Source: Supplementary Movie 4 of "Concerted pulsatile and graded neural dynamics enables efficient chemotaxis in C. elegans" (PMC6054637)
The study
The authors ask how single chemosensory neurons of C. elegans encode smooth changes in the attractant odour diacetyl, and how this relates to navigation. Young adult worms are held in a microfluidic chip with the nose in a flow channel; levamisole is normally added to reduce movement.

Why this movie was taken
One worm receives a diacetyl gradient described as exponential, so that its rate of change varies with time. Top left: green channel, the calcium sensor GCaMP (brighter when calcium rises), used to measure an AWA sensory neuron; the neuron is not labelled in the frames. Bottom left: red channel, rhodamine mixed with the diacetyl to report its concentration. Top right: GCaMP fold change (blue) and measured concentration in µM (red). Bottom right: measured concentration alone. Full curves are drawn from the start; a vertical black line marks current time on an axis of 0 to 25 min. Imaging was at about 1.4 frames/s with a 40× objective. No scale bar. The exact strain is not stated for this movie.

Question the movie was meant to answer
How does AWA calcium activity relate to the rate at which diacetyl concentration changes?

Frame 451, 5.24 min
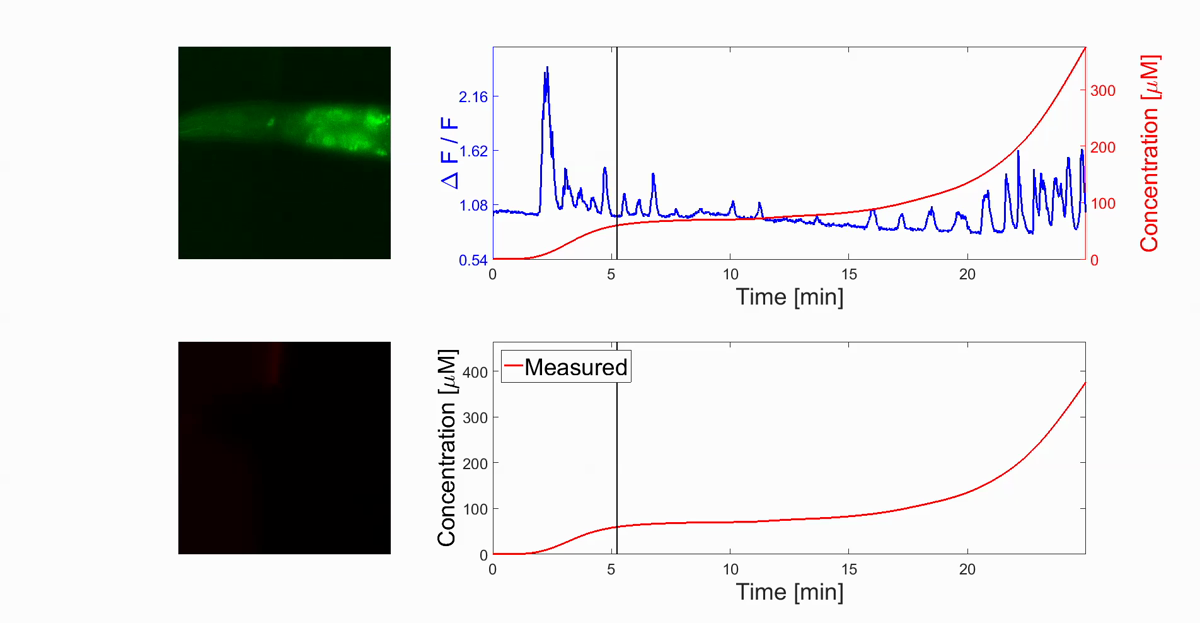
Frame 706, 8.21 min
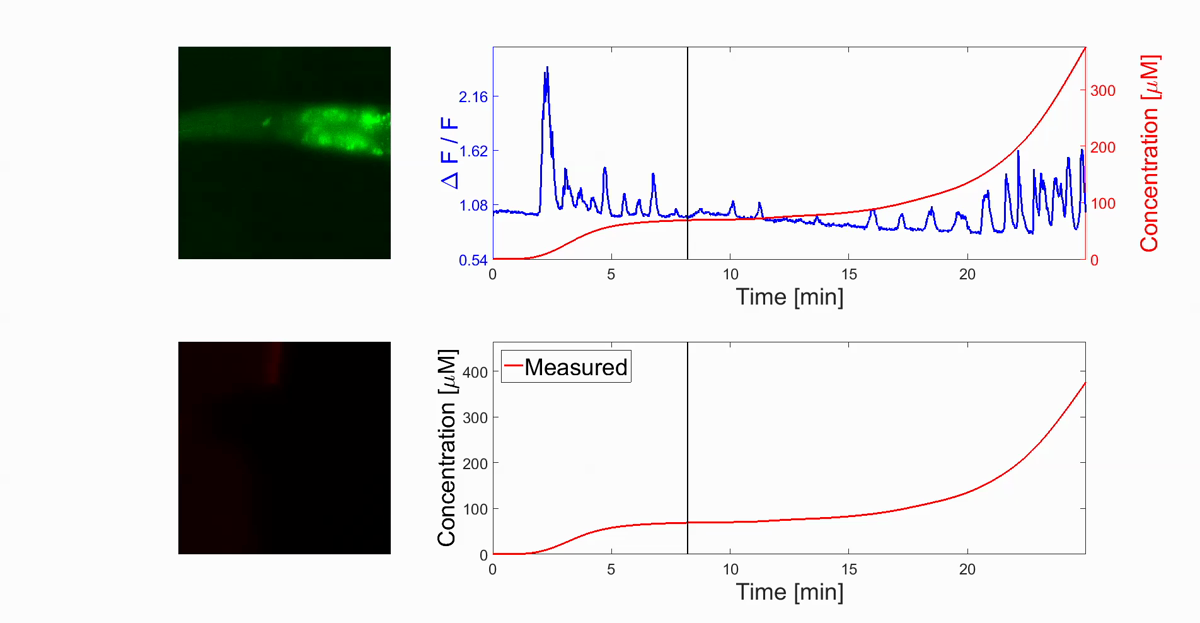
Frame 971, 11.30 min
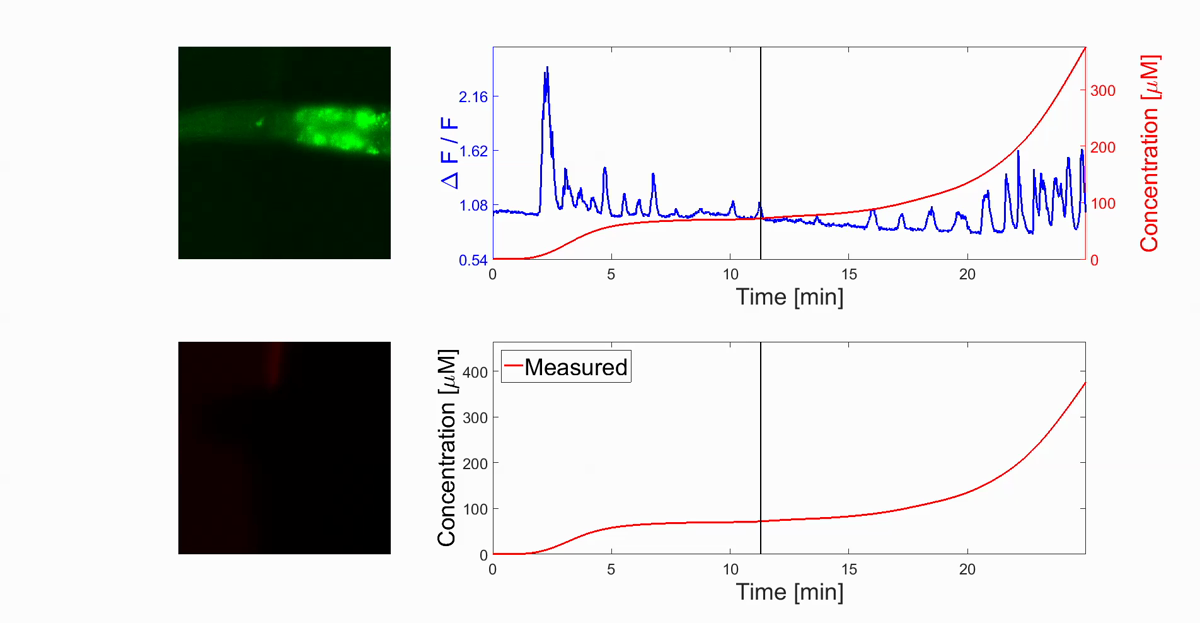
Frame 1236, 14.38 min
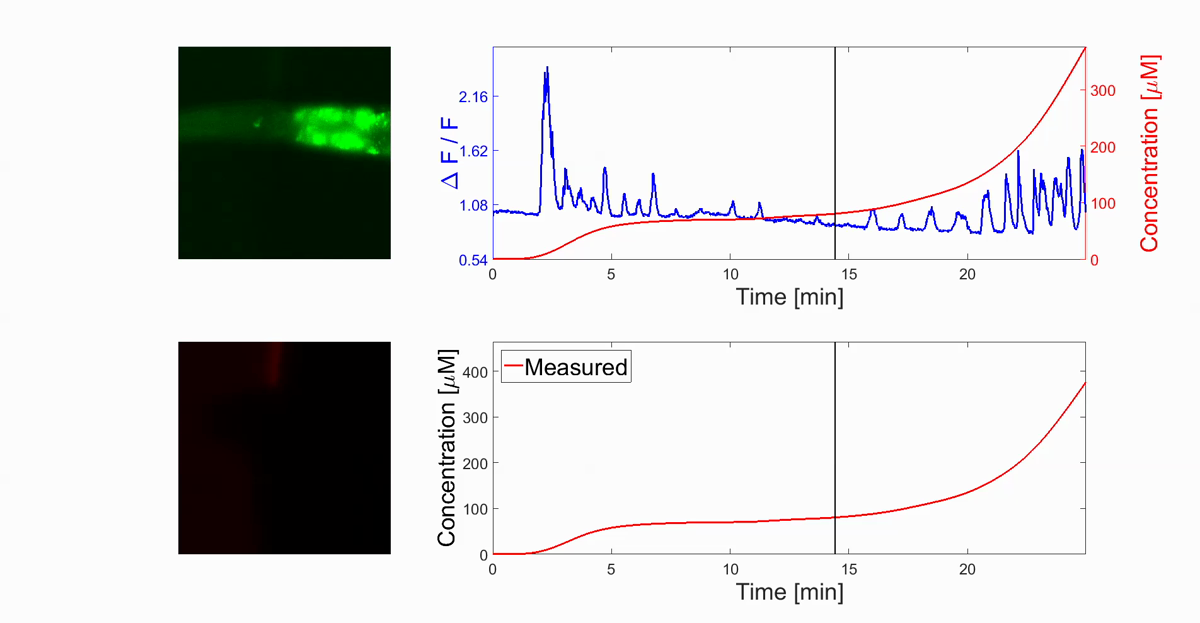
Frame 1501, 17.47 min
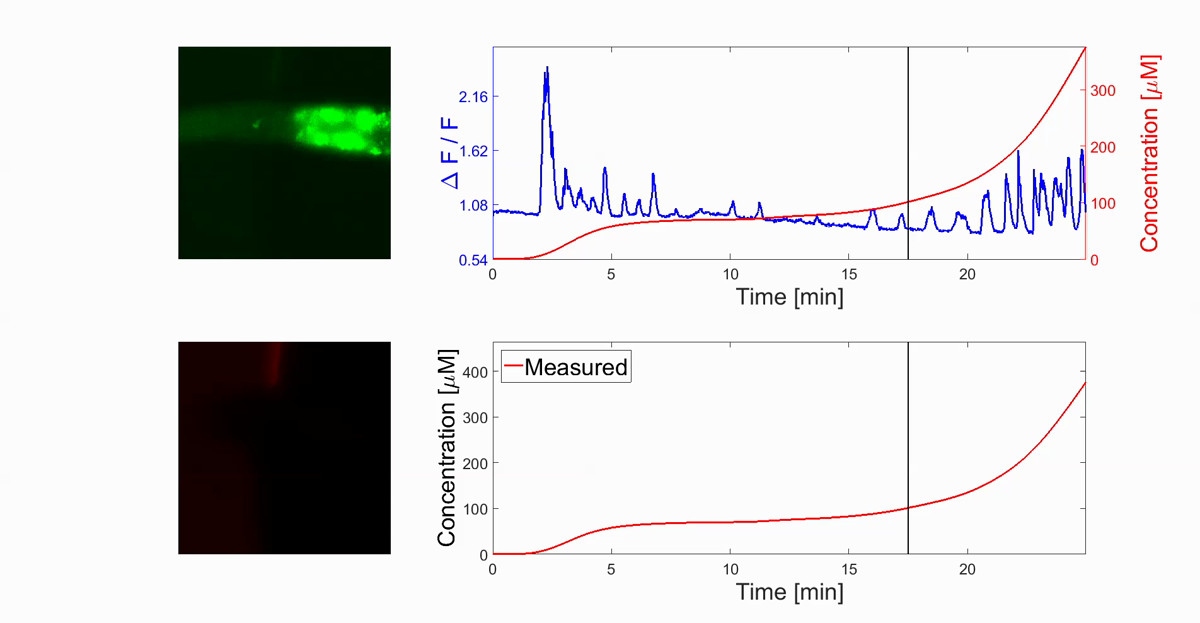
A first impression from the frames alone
AWA pulse rate shows hysteresis: pulsing persists on a falling slope that fails to restart it later. Seen in frames: as the odour rise slowed, AWA still fired 1.2- to 1.4-fold pulses every 30-50 s at 5.5-6.8 min, on only about 3-6 µM per minute (4-9% of background). During the later acceleration, a similar slope near 12-15 min gave almost nothing, and 7-17 µM per minute (8-13%) at 16-20 min gave one pulse per about 70 s. Neither absolute nor fractional slope is therefore a single-valued predictor. Inference: either slow desensitisation raises the threshold over minutes, or AWA compares the present with a long memory. In the second case the early steep rise would keep it excitable after the slope has dropped. A persistent excitable state left by the first pulse is a third option. Some pulses may be stochastic, and this is one worm.

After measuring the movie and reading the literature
Smell neuron pulses more early than late
In one worm, a smell neuron pulsed about three times more often while an early odour rise was levelling off than when the odour later rose again equally fast, but only eight pulses are compared, the difference is weak once the odour already present is allowed for, and it did not show up in pulse counts in the one other movie that could test it.

The comparison rests on eight pulses in one worm, four on each limb, and the test it most needs, the same stimulus in more worms, could not be run here. As odour first arrives the AWA neuron gives one large calcium pulse, then smaller ones as diacetyl levels off near 65-70 uM. Tracking the soma with background removed recovers the plotted pulses, without position jumps at the early ones. The reader's timings hold: 32-50 s apart at 4.7-6.7 min, 66-76 s apart at 16-19.6 min.

At 2-12 uM/min the neuron fired four pulses in 2.28 min on the falling limb and four in 7.72 min on the rising limb (p=0.085). If pulses are treated as regular, as they fairly are in this cell, a neuron following absolute slope alone would rarely do this (one-sided 0.001-0.002), but moving the lower edge to 2.5 gives 0.01-0.28, and the band was chosen after seeing the trace. When slope is divided by background, no setting is significant (0.06-0.94). So absolute slope alone is doubtful; the reader's rejection of fractional slope is not supported. 'Fails to restart' overstates it, since pulsing resumes from 16 min.

Other movies are mixed. Movie 6, the only one with the same order of limbs, shows 4 v 3 pulses in each AWA cell. With the order reversed, the earlier limb is more active in Movie 5 (7 v 2, p=0.041) and perhaps one of two Movie 6 cells. At near-constant slope Movie 1 slows, but Movie 7 keeps its pulse rate and loses only amplitude late.

The supplement offers a plain account: the authors gave a 10% step and five minutes to adapt before the exponential. The early bout is most simply the end of that response, and the later rise acts on a neuron at higher background. This is inference. My threshold model reproduces the pattern with adaptation times of seconds or of many minutes and gives the opposite asymmetry more often, so it identifies no memory. The same group already models AWA with logarithmic sensing and negative feedback.

One point remains. The source suggests AWA may read the sign of the second derivative; by that rule alone this worm should be quieter on the early limb, and it tends the other way. One worm cannot refute it; the other worms behind Supplementary Fig. 7 could test it.

Verdict: real pulses, a threefold but fragile asymmetry against absolute slope, a known kind of history dependence, mechanism untested.

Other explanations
(1) Chance plus choice of band, about 28%. For: two-sided p 0.085 at best, no repeat in Movie 6, post-hoc band, source calls AWA stochastic. Against: pulsing in this cell is fairly regular (fitted shape 3.4-6), which makes a slope-only account unlikely at 2-12 uM/min. (2) Stimulus measurement or motion, about 7%. For: the worm slid forward about 30 pixels with jumps near 2.9 and 8.2 min; dye near the nose dips at about 8-13 min; supplement says odour may arrive about 1 min early. Against: no position jump at the early pulses; authors find no location-activity correlation in 17 experiments. (3) Excitable state left by the first big pulse, about 5%: not separable here; a pure step gave one pulse in Fig. 1b,c, though that step was sharper and larger. (4) Bleaching: rejected as main cause, late pulses reach 1.33-1.51 of local baseline at 16-20 min and 2.72 at 22 min. (5) Sign of second derivative alone: predicts fewer pulses on the early decelerating limb; the tendency here is opposite, in one worm.

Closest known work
PMC6054637 (source, opened): history-dependent AWA pulsing at equal slope; limb order differs. PMC9476886 (Ruach 2022, opened in passages): nearest mechanism, a negative-feedback GPCR model with logarithmic sensing, stair-shaped inhibition as memory and lengthening pulse intervals; it says it is mathematically analogous to the Levy and Bargmann adaptive threshold for AWC. Left as new: only the matched-slope comparison of a pre-step tail with a later rise, in one worm. Abstracts only: PMC12363872 (two-timescale adaptation), PMC5186757 (cockroach odour ramps). Larsch 2015, cited in the source for history-dependent adaptation, not found by search and not read.

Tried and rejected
Fractional-slope matching (difference not significant). Largest pulses only (prominence >0.45): 2 v 1 at 2-12, 1 v 3 at 5-20 uM/min. Lags of -1 to +1 min. Slope plus time or concentration fits (little gain). My first model scan, which printed only short adaptation times because the list was cut off: rerun by time constant, not discriminating. Bleaching; pulse-linked motion. Spline slopes before about 1.5 min and at record ends unreliable, not used. Other movies' axes were calibrated by hand. Could not be run: the other eight exponential worms, repeated or up-down-up slopes, matched exposure. Movies 2 and 3 not opened (freely moving, light activation).

